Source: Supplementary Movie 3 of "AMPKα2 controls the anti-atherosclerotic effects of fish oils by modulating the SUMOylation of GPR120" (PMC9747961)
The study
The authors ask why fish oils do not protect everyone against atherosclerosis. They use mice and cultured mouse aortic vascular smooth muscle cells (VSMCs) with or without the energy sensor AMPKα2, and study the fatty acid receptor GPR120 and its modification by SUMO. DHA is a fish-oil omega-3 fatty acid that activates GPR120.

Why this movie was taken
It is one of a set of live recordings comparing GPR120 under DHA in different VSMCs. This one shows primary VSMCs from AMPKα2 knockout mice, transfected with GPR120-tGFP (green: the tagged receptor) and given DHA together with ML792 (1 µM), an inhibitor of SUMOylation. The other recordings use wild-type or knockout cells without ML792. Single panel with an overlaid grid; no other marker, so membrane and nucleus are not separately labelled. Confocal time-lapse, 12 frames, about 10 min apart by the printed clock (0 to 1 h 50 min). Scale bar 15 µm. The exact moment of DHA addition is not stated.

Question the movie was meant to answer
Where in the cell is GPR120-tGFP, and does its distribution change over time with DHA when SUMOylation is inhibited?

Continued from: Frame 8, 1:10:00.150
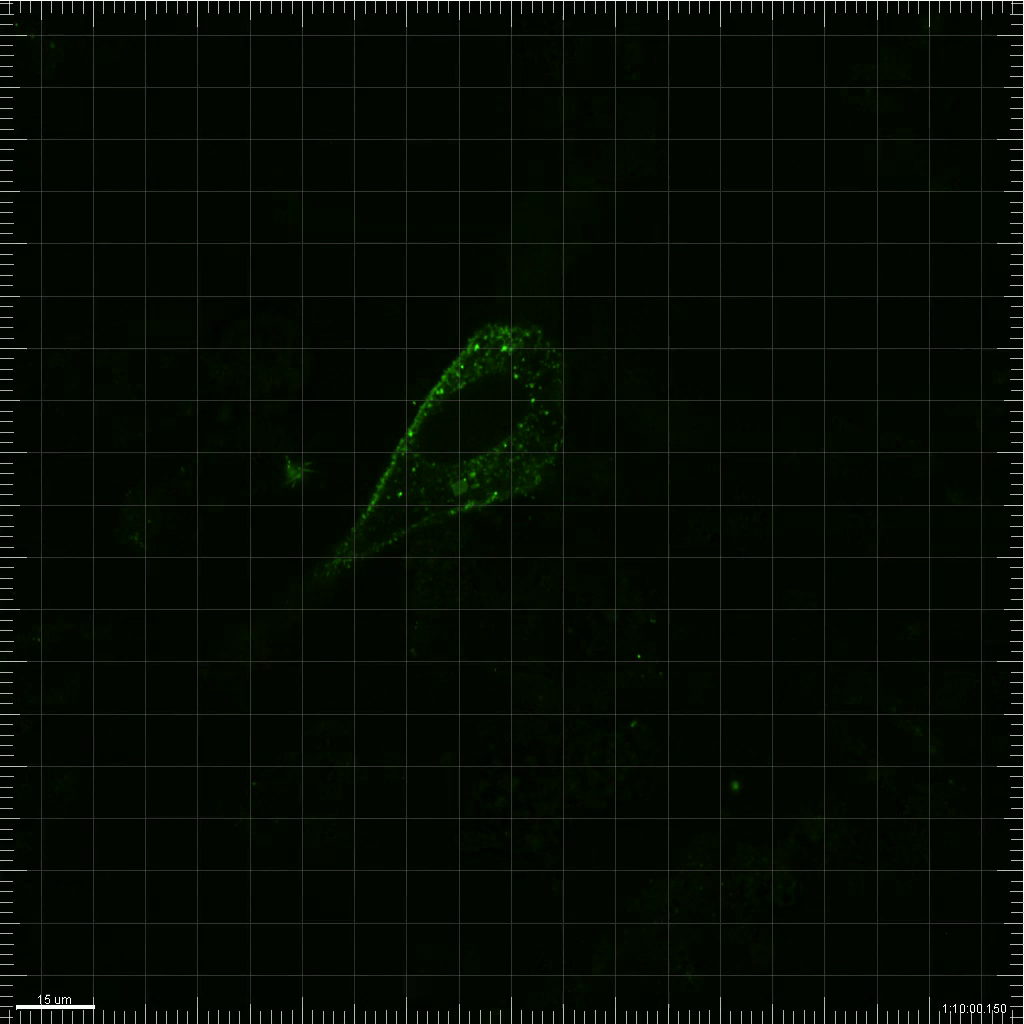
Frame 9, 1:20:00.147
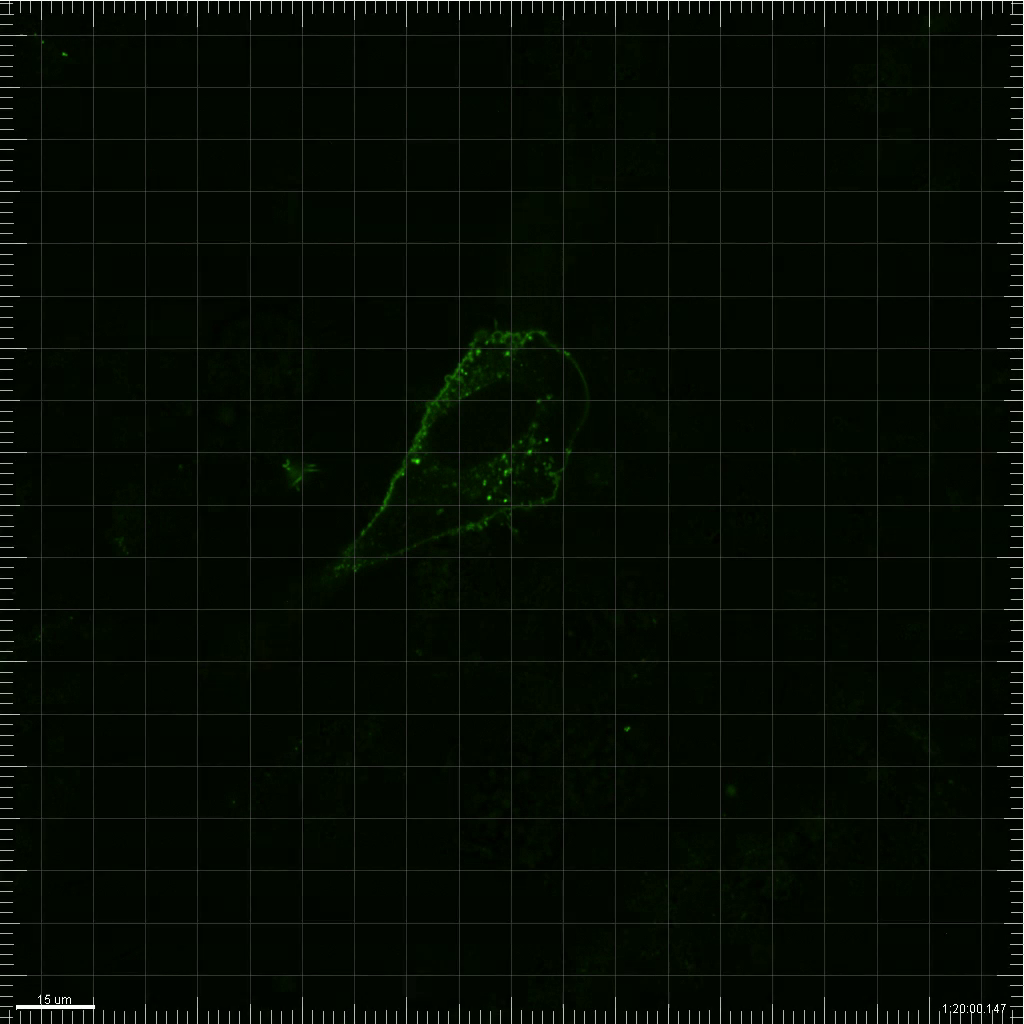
GPR120 now outlines nearly the whole cell, the clearest sign so far that much of it sits in the surface membrane after 80 minutes of DHA with ML792. Opposite the flank, the margin swells outward by about 5 µm as a smooth, thin, receptor-lined bulge almost free of puncta. This looks like a broad bleb: membrane probably came away from its actin cortex and was pushed out by internal pressure, with receptor spreading into it and vesicles left behind. Small rings about 2 µm wide along the flank and upper edge, probably lesser blebs or membrane vesicles, support this. Fine threads at the upper and lower margins could be retraction fibres or filopodia.

Cytoplasmic puncta are fewer, most of them clustered beneath the far side of the nucleus. Recycling to the surface could contribute, but degradation or a changed section could too. The lower process stays visible, so focus alone is a poor explanation for the new bulge. Blebbing may reflect contractility or stress from light, DHA or ML792; none can be singled out here.

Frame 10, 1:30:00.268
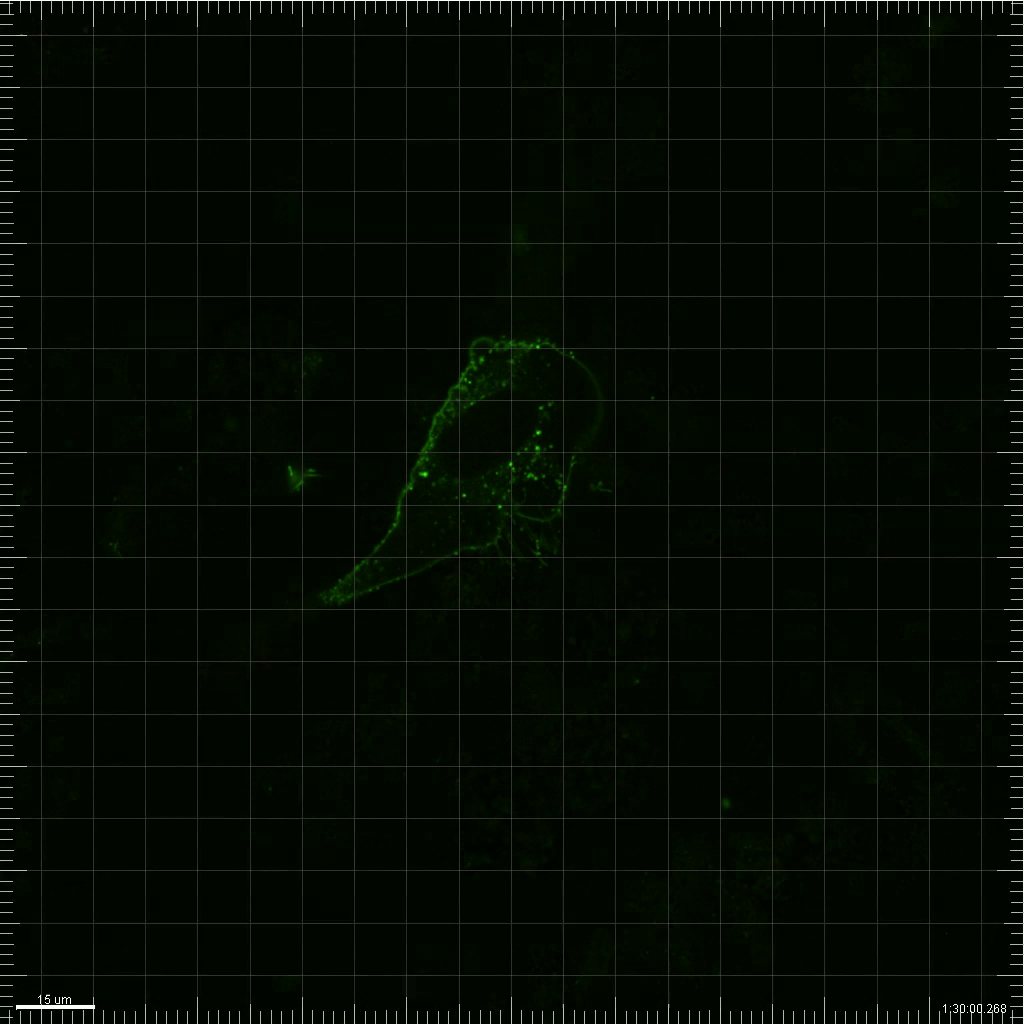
GPR120 remains at the cell edge and in discrete vesicles after 90 minutes, while the surface that carries it is still being remodelled. The small bleb at the upper corner has grown to about 4–5 µm, supporting local membrane detachment from the cortex. The broad bulge persists and reaches another 2 µm or so outward. Blebs typically retract within 1–2 minutes (PMC4632591), although those that lead migrating cells can be stabilised (PMC3989058), so it may be a stabilised bleb or a lamella-like extension.

Between a rounded lobe beneath the nucleus and the lower process, the margin has moved out by several micrometres and receptor-bearing threads fan outward, probably retraction fibres or filopodia. The lower tip lies about 5–6 µm further out; a change of section could reveal both, so respreading is unproven.

The bright punctum beside the flank has shifted by almost 3 µm, and vesicles elsewhere by roughly 2 µm in much the same direction. Background debris moved about 1 µm, so the cell's contents are probably moving together rather than each vesicle travelling alone. Other vesicles remain clustered on the far side of the nucleus, with several scattered into the lower process. No net internalisation is evident.

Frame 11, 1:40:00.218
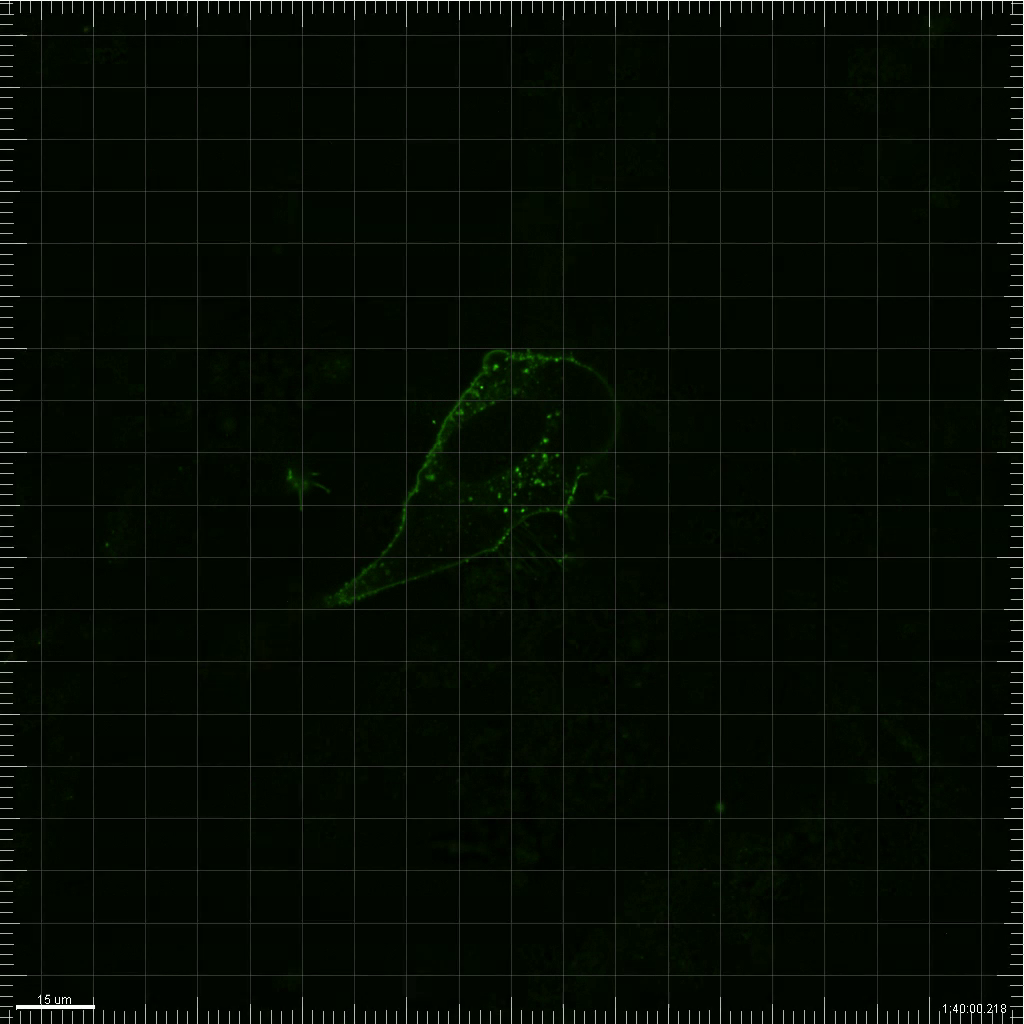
The cell is losing its lower side margin and starting to shift toward its broad bulge, while GPR120 stays both at the surface and in a stable group of vesicles. The rounded lobe beneath the nucleus has withdrawn by about 4 µm relative to nearby vesicles and become a concave arch between two anchored corners. Receptor-bearing threads extend from it over the vacated ground. Cortical actomyosin has probably pulled the margin in between adhesions, so retraction fibres now seem likelier than filopodia.

Several puncta on the far side of the nucleus keep the same spacing while moving together by about 2 µm, and the bulge margin has advanced 2–3 µm as the upper corner drew in by a similar distance. Background debris hardly moved, so this is the cell body carrying its vesicles along rather than drift. Late endosomes, lysosomes or Golgi elements held around the nucleus could all travel this way. The bright punctum beside the flank has dimmed, through lost cargo, bleaching or focus.

The broad bulge and corner bleb persist, further against ordinary short-lived blebs. The receptor-lined edge remains continuous around most of the cell, so net internalisation is still not evident.

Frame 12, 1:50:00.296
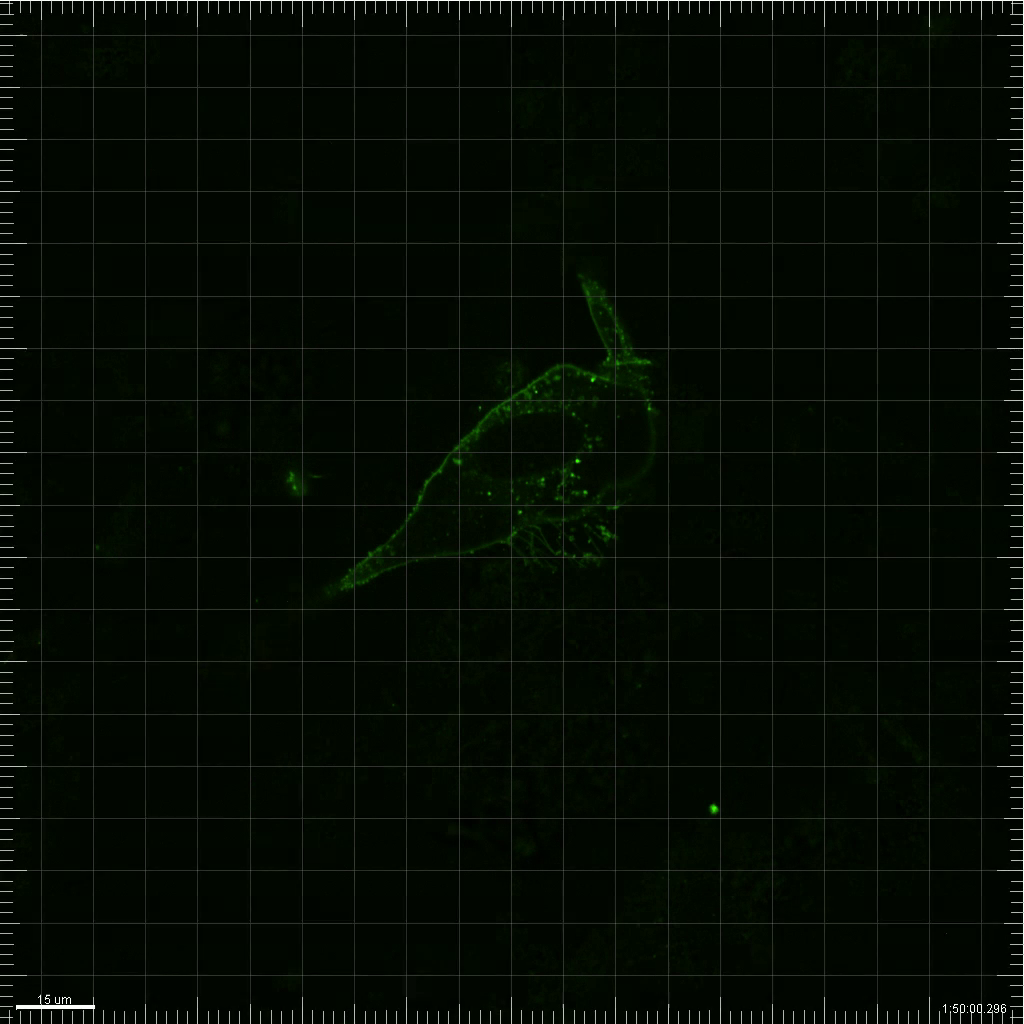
The cell body has shifted toward its broad bulge, carrying its GPR120 pools with it. The nuclear oval and bulge margin have moved about 6–7 µm that way, well beyond any field drift, while the upper corner and its bleb have been drawn in, leaving only faint signal. This looks like contractile translocation, with adhesions released behind. Beneath the nucleus, the arch's far corner has detached, and more beaded threads trail over vacated ground, strengthening the retraction-fibre reading.

A receptor-lined process, about 17 µm long and holding puncta, now projects from the upper end. It may be a rapid protrusion, or the earlier upper process back in the section. The bulge has persisted for 30 minutes and lies on the side toward which the body moved, so a stabilised leading bleb, as in some migrating cells (PMC3989058), or a lamella fits better than a transient bleb.

Vesicles still cluster on the nucleus's far side, and the flank band is continuous. Edge signal is now about twice the cytoplasmic level, whereas the two were similar at the start, mainly because the cytoplasm has dimmed by more than half. Over 110 minutes there is no sign of net internalisation; retention at the edge with loss of intracellular signal fits better, though focus and bleaching may contribute, and one cell cannot show whether ML792 causes it.

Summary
GPR120 senses fatty acids such as DHA. In other cells, agonist-bound receptor can be endocytosed, then recycled or degraded (PMC8154576), and SUMOylation can alter protein trafficking. In this AMPKα2-null smooth muscle cell, with SUMOylation inhibited, GPR120-tGFP began in an edge band along one flank and in puncta around a receptor-poor nucleus (0:00). From 0:10 to 1:00, perinuclear puncta became dense while the band persisted and the processes shortened and faded; retraction and a changing focal plane probably both contributed. From 1:10, receptor lined more of the margin, and by 1:20 it outlined nearly the whole cell, with more sparsely spread puncta. A broad, vesicle-poor bulge appeared opposite the flank at 1:20 and persisted. At 1:40 the margin beneath the nucleus withdrew, leaving receptor-bearing threads, probably retraction fibres, and the body began to shift toward the bulge. By 1:50 it had moved a further 6–7 µm, and a process holding puncta projected from the upper end. Actomyosin contraction and adhesion release probably drove these shape changes.

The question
The movie answers this partly. GPR120-tGFP lies at the cell edge, probably in or just beneath the surface membrane, and in cytoplasmic vesicles; the nucleus stays largely receptor-poor. Edge and cytoplasm were about equally bright at 0:00, 0:30 and 1:00. The edge was about 1.5 times brighter at 1:10 and about twice as bright by 1:40–1:50, because cytoplasmic signal fell by more than half while the edge kept most of its signal. Puncta per area of cytoplasm also roughly halved from the start. No lasting net internalisation is seen; the late balance favours the edge. Focal change, bleaching and altered cell shape could contribute: surrounding objects keep changing and never regain their opening appearance. Without markers, surface and submembrane receptor cannot be separated. In the paper's two recordings of knockout cells given DHA without ML792 and carrying unmutated receptor, receptor stays concentrated around the nucleus for an hour and no such outline develops. That fits an effect of ML792, but with few cells, different display settings and frame intervals, and unknown DHA timing, it does not prove one.

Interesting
First, receptor-bearing, beaded threads remain where the margin withdrew (1:40–1:50). They are probably retraction fibres; swellings on them could become migrasomes (PMC9950420), which would shed receptor from the cell. I am fairly confident of the fibres, but migrasomes are a guess. Faster imaging with tetraspanin-4 and an actin marker would test this.

Second, the broad bulge persists for 30 minutes with few vesicles, and the body then moves toward it. It could be a stabilised bleb or a lamella that excludes organelles; confidence is low. Membrane and F-actin markers, z-stacks, and blebbistatin or Arp2/3 inhibition would distinguish them, with vehicle, DHA-only and ML792-only controls for drug effects.

Third, cytoplasmic receptor fades while the edge holds its signal. Recycling, degradation of the internal pool or endosome fusion could explain this, but so could focus; confidence is low. Z-stacks with Rab5, Rab11 and LAMP1 markers, plus pulse-labelled surface receptor, would trace its origin and fate.

